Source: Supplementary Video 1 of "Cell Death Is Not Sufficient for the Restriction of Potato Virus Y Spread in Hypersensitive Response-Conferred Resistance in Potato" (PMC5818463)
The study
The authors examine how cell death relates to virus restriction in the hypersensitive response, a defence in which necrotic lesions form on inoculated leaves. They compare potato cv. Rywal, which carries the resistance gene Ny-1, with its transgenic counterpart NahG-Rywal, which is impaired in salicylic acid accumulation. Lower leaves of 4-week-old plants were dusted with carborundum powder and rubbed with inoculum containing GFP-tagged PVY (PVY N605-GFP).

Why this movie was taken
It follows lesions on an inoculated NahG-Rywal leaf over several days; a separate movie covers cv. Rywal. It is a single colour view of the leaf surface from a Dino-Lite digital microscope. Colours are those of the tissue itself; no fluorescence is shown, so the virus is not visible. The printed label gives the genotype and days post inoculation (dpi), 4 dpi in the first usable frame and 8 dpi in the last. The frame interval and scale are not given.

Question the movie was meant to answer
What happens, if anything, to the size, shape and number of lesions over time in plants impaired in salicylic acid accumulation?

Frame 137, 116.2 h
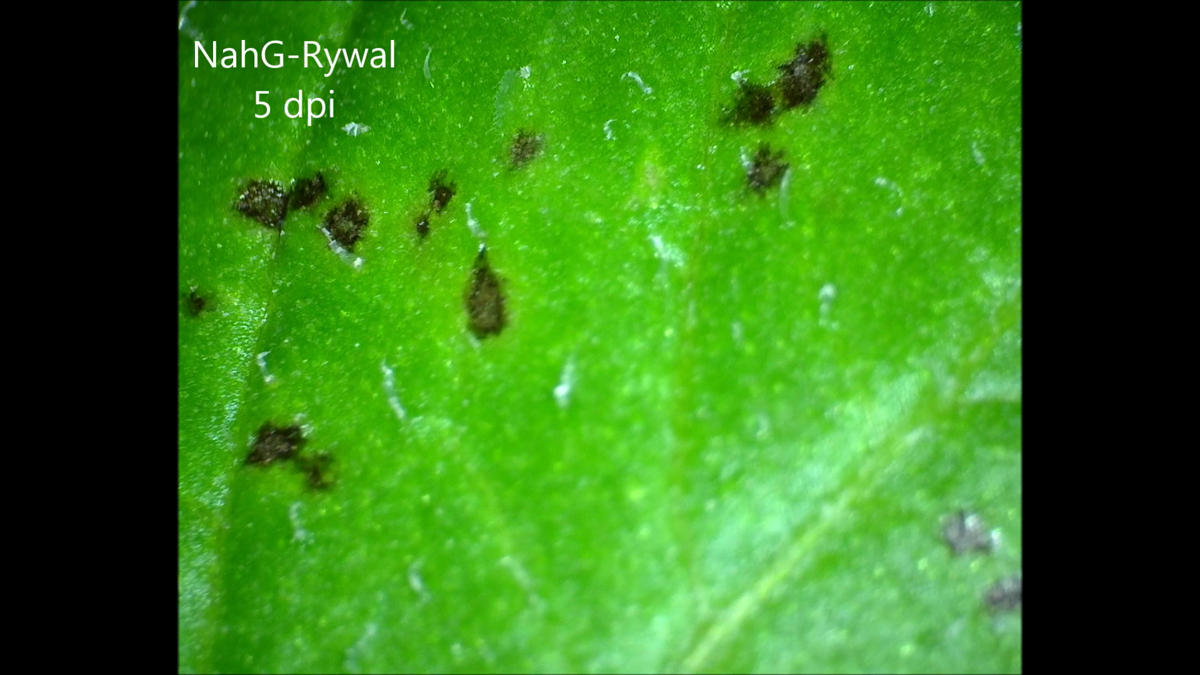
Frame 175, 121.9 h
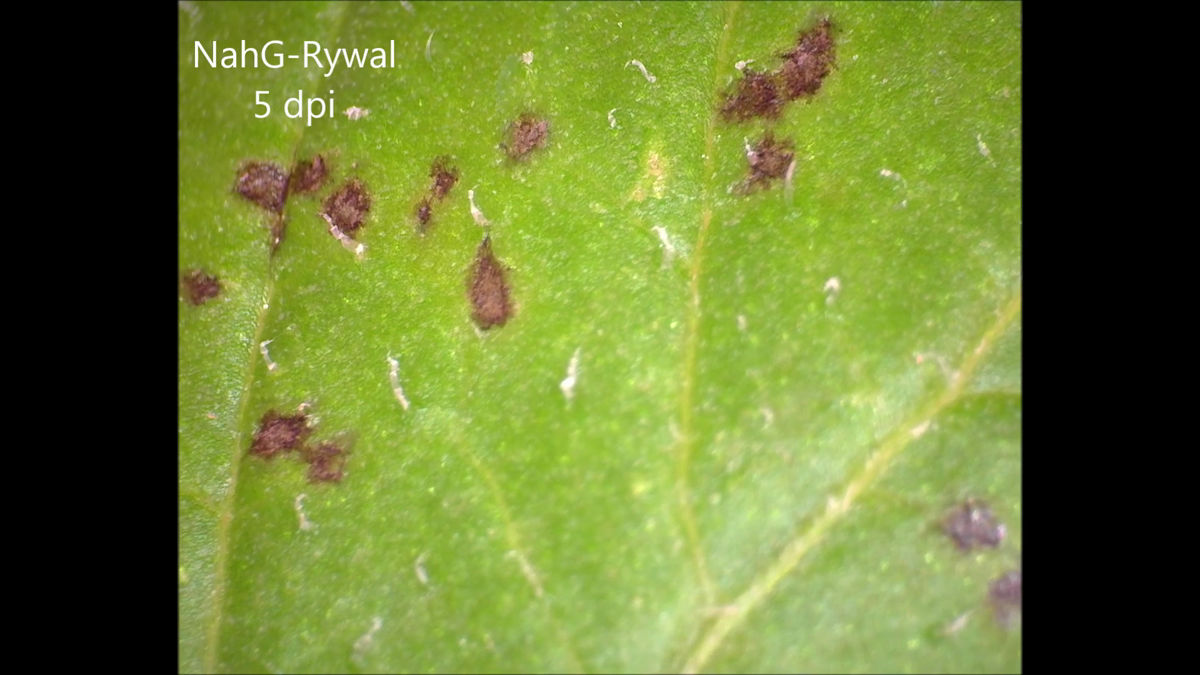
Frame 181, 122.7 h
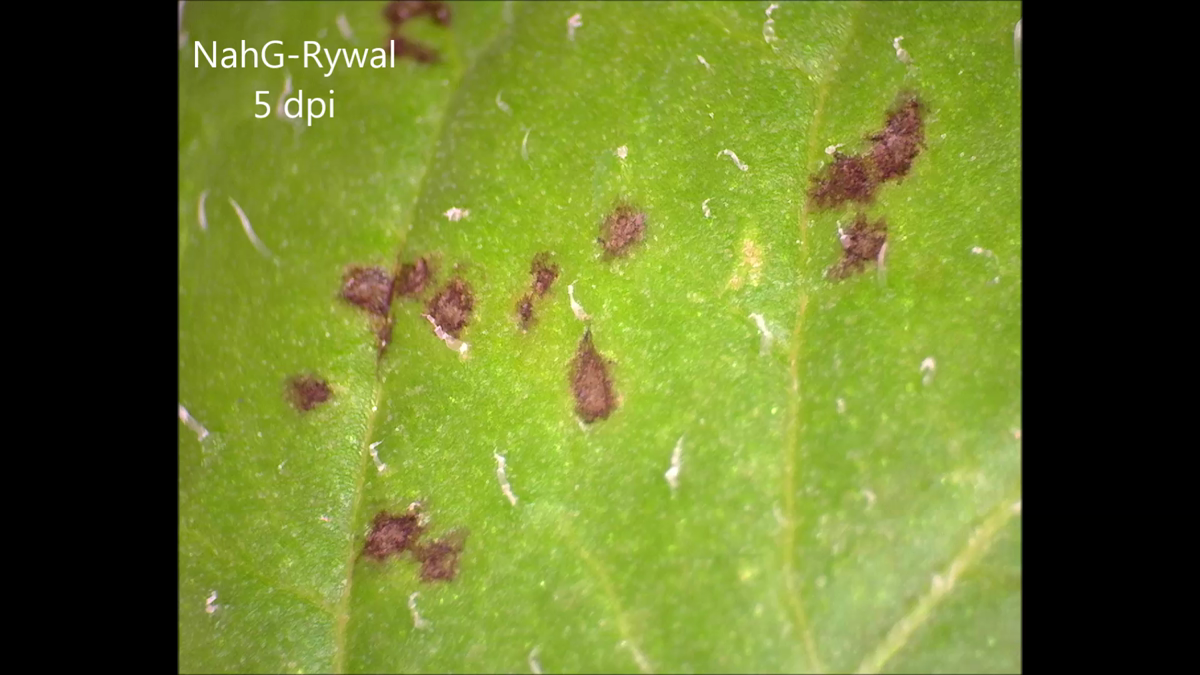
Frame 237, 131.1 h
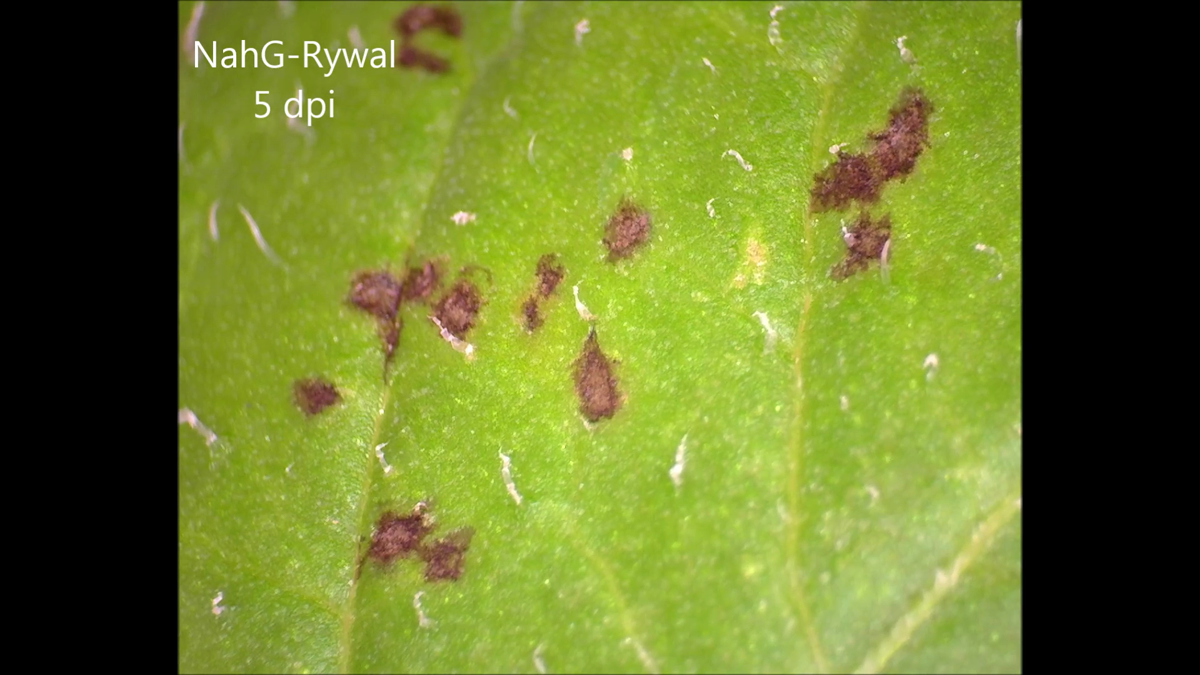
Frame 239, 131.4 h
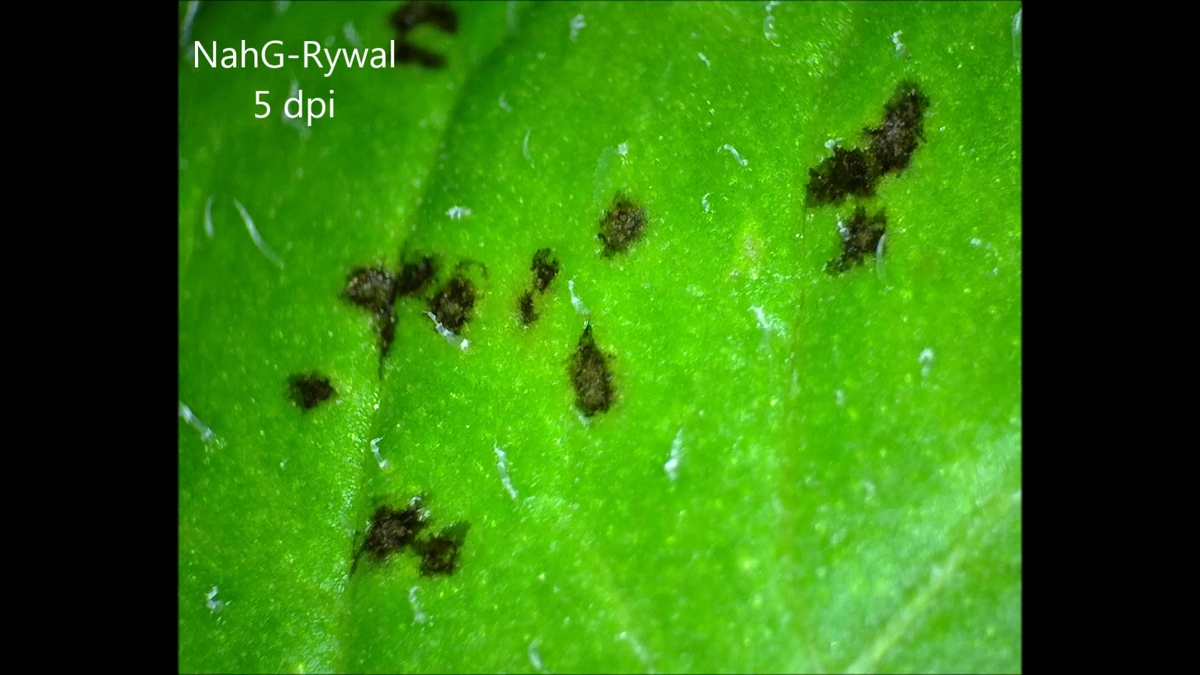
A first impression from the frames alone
Cell death spreads in four roughly daily pulses at separate foci, starting in the probable night. Seen: growth quickens from about 112–114, 135, 161–163 and 187–188 h, each time about 4–6 h after the lighting change that probably marks lights-off. Slow or static periods lie between the pulses. Foci that do not touch advance together, most clearly at 135–139 h. Inference: fresh cell-to-cell entry of PVY would not be synchronised between distant foci, so a leaf-wide factor probably gates the collapse of cells already infected or primed. Candidates are temperature, humidity and water status, carbohydrate supply, or the plant's clock. If the microscope lamp stays on in the probable night, local darkness alone is a poor explanation. The pulses persist with salicylic acid accumulation impaired, so any gate probably does not need normal salicylic acid. The background does not predict a rhythm.

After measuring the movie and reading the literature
Virus-induced leaf death spreads fastest around dawn
On the two potato virus Y-infected leaves filmed, one of each genotype, dead spots usually slowed towards dusk and grew fastest late in the night and in the first hours of light; this held on all four nights in the normal plant, but on only three of four nights, one of them weakly, in the plant short of salicylic acid.

No test of cause is possible here: there is no constant-light, constant-temperature or GFP time-lapse movie, and only one leaf per genotype. NahG night 4 runs against the claim, with 5 of 6 lesions not fastest late in the night.

The source paper says lesions expand continuously. The movies show that the rate varies with time of day. Green frames are almost certainly night: both movies show about 58 green frames in each 172, and duplicate spacing fits 10-min imaging under 16 h light and 8 h dark, the photoperiod of a sister protocol. The first reader's hours are therefore stretched.

I segmented each lesion against local leaf background and fitted growth within one lighting state at a time. In NahG-Rywal, night 2 is unmistakable: total growth climbs from 44 to 334 to 785 px/h, stays at 752 in early light and falls to 139 by evening; new dead tissue is visible by eye. Night 1 is clear, night 3 weak. Night 4 peaks early, largely as a gap beside the central lesion closes. So "four pulses" is not supported.

Video 2 is the stronger case. Two separate Rywal lesions grow fastest in the last third of all four nights, 8 of 8 lesion-nights at three thresholds; NahG gives 16 of 24. Growth peaks around lights-on and slows later: mid-day exceeds evening in 12 of 12 NahG and 5 of 6 Rywal lesion-days, although one Rywal lesion has secondary daytime rises. Independent shifting of cycles gives p = 0.008 for three NahG cycles and 0.0003 for four Rywal cycles. All 15 NahG lesion pairs and the single Rywal pair correlate positively. White-only night-versus-day comparison is mixed, since the fast period straddles lights-on.

Acceleration before lights-on excludes lights-on as trigger. Common timing suggests a factor shared across the leaf (inference). Its appearance in the NahG leaf suggests normal salicylic acid accumulation is not essential, on one leaf only. Clock, redox rhythm, cooler nights, water and carbon remain untested, as does rhythmic virus movement.

The daily stills for five experiments, including the Video 2 leaf, cannot show this, and the text does not mention it. The nearest known result is morning-biased immune cell death in Arabidopsis. What remains new is repeated daily acceleration of spreading virus lesions: a modest new case of a known kind.

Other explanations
1. Lighting or segmentation artefact, about 7%. For: separate thresholds and steps at switches. Against: the rise lies inside the green phase, the decline inside the white phase; Rywal gives 8 of 8 at three thresholds; sharpness is fairly stable within segments, apart from a rise late on night 2 (4.91 to 5.91); new dead tissue is visible in frames 241-293.
2. Cooler nights, about 25%. For: a sister protocol has 21 C light/18 C dark, 75% humidity; the Ny-1 response is temperature dependent. Against: growth stays high for hours after lights-on; a lagged effect is not excluded. Chamber temperature in this study was not found.
3. Water status at night, about 10%: unmeasured, not excluded.
4. Night carbon depletion, about 15%: fits the phase, untested.
5. Rhythmic virus multiplication or movement: GFP not followed, not excluded; synchrony would still need a shared factor.
6. Leaf stretching. Against: Rywal lesions are 255 px apart at start and about 258 at end while areas grow several-fold.
7. Merging or lesion age. Probably explains NahG night 4 and may explain part of the large night 2. It does not explain the two separate Rywal lesions.

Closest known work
PMC12452835 (opened in passages), nearest: Arabidopsis immune-induced cell death is stronger when triggered in the subjective morning, in constant light, persists in a clock-defective line, and needs redox rhythm and jasmonate/ethylene; it cites an earlier report of morning gating over two cycles. Same: morning-biased hypersensitive death. New here: repeated daily acceleration of spreading virus lesions in potato, in one Rywal and one NahG leaf. Not shown here: any clock dependence.
PMC3237580 (opened in passages): potato-PVY, 16-h photoperiod, cooler nights; no lesion rhythm in passages read.
PMC3935562 (opened in passages): Rywal/NahG-Rywal and PVY; no relevant hit.
PMC5818463 (source, opened): continuous expansion only.
PMC4982060, PMC3205005 (abstracts only): time-of-day susceptibility to a fungus and a bacterium; no lesion-growth rhythm.

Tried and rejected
Full-resolution segmentation returned nothing; redone at half size. First Video 2 tracker lost lesions after frame 333 and was re-initialised; one lesion is unmeasured at frames 335-375. White-only night v day brackets are mixed: NahG night beats following day in 1 of 6 (cycle 1; day cut short), 6 of 6 (cycle 2), 3 of 6 (cycle 3); Rywal 1 of 2, 2 of 2, 1 of 2, with a fourth bracket unusable. This is expected if the fast period straddles lights-on, but is not evidence for night over day. A first-3-h morning v evening test returned no values because of a sample cut-off; only hours 5-10 v 10-16 were usable. Jumps at frame 177 and at lighting switches were excluded. Smoothed rates are padded at segment ends, which exaggerates the dusk minimum.

